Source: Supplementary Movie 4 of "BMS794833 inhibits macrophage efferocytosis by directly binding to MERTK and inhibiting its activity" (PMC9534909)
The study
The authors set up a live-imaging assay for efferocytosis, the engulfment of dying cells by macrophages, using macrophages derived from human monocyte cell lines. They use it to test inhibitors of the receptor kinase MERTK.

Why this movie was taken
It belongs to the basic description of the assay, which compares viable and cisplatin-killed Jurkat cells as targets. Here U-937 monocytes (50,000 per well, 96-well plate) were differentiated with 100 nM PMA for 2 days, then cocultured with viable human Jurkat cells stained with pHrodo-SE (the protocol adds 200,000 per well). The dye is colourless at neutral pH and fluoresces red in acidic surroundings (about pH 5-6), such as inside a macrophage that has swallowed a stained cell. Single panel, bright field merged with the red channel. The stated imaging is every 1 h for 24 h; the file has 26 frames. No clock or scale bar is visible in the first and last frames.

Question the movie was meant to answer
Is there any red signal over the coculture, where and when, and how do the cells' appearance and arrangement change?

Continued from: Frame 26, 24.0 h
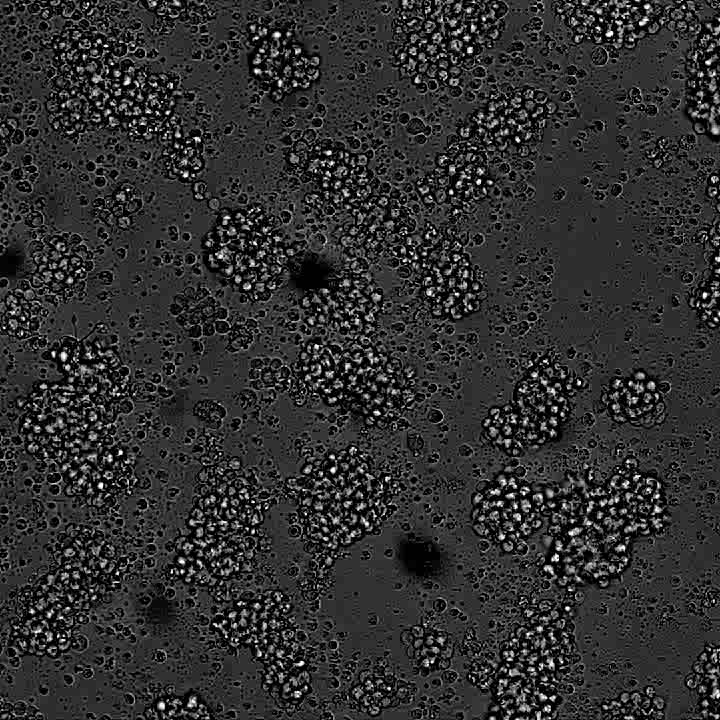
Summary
Macrophages normally engulf dying cells after sensing exposed phosphatidylserine, partly through MERTK, and acidify them in phagosomes, where pHrodo would fluoresce. Here viable Jurkat cells met PMA-treated U-937 cells, and the mixture assembled into aggregates without detectable acidified uptake. At 0 h the cells lay singly or in loose groups. By 1.0 h they had formed islands, which tightened and joined into cords by 1.9 h and became thick mounds by 5.8 h. From about 6 h to the last changing frame, the mounds behaved like motile, cohesive droplets: they fused, rounded, necked and parted in different local directions. Cell-cell adhesion, contractility and motility probably drove this, although currents may have helped early. A few probable macrophages extended processes, one for about three hours, but widespread spreading was not seen. One large round cell became mottled by 10.6 h and shrank by 23.0 h, and probably died. The 24.0 h frame almost certainly repeats its predecessor, so the labels run slightly early and the arrangement at 23.0 h is probably the true endpoint.

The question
No pHrodo signal was evident anywhere in the coculture, from 0 h to the last frame, so there is no time or place of uptake to report. The cells' arrangement changed strongly: dispersed at 0 h, clustered by 1.0 h, mounded by 5.8 h, and repeatedly rearranged at 13.4, 20.2 and 23.0 h. The companion movies make the absence informative. U-937 cells given cisplatin-killed Jurkat show a few bright spots by the second frame and signal over almost 4% of the field at the end; given pHrodo particles, they reach about a third of the field. These macrophages can therefore eat, and the red channel can report it. Killed Jurkat alone stay dark. The movie thus supports poor uptake of viable Jurkat cells, although rare, weak or non-acidified uptake could be missed, display settings may differ between wells, and crowded mounds hide individual cells.

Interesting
1. The cells aggregated within an hour. In the companion particle well, U-937 cells without Jurkat are already in mounds, and in other work phorbol ester makes U-937 cells form three-dimensional aggregates (PMC3191470). Killed Jurkat alone stay mostly dispersed. U-937 stickiness is therefore a likely driver, but how far living Jurkat cells join through LFA-1 and ICAM-1 is unknown. Viable Jurkat-only wells, blocking antibodies to CD11b and LFA-1, and differently labelled cell types would separate these.

2. The mounds round up like droplets, yet broad joins can fail, as at lower right between 21.1 and 23.0 h. Motility may stretch links while adhesion and contractility restore compactness. I am confident of the reversibility, but not of the forces. Imaging every few minutes with differently labelled cell types, with and without myosin or actin inhibitors, would test this.

3. Granular bodies and particles lie on the cleared ground without pHrodo signal, yet the companion THP-1 macrophages given viable Jurkat show sparse signal from the first frame, rising to under 1% of the field. Perhaps THP-1 macrophages eat the few dying Jurkat cells that U-937 macrophages leave, or the debris here is unstained U-937 material. Another possibility is a different signal threshold. Confidence is low. Annexin V, a U-937 label and equal display settings would distinguish these.

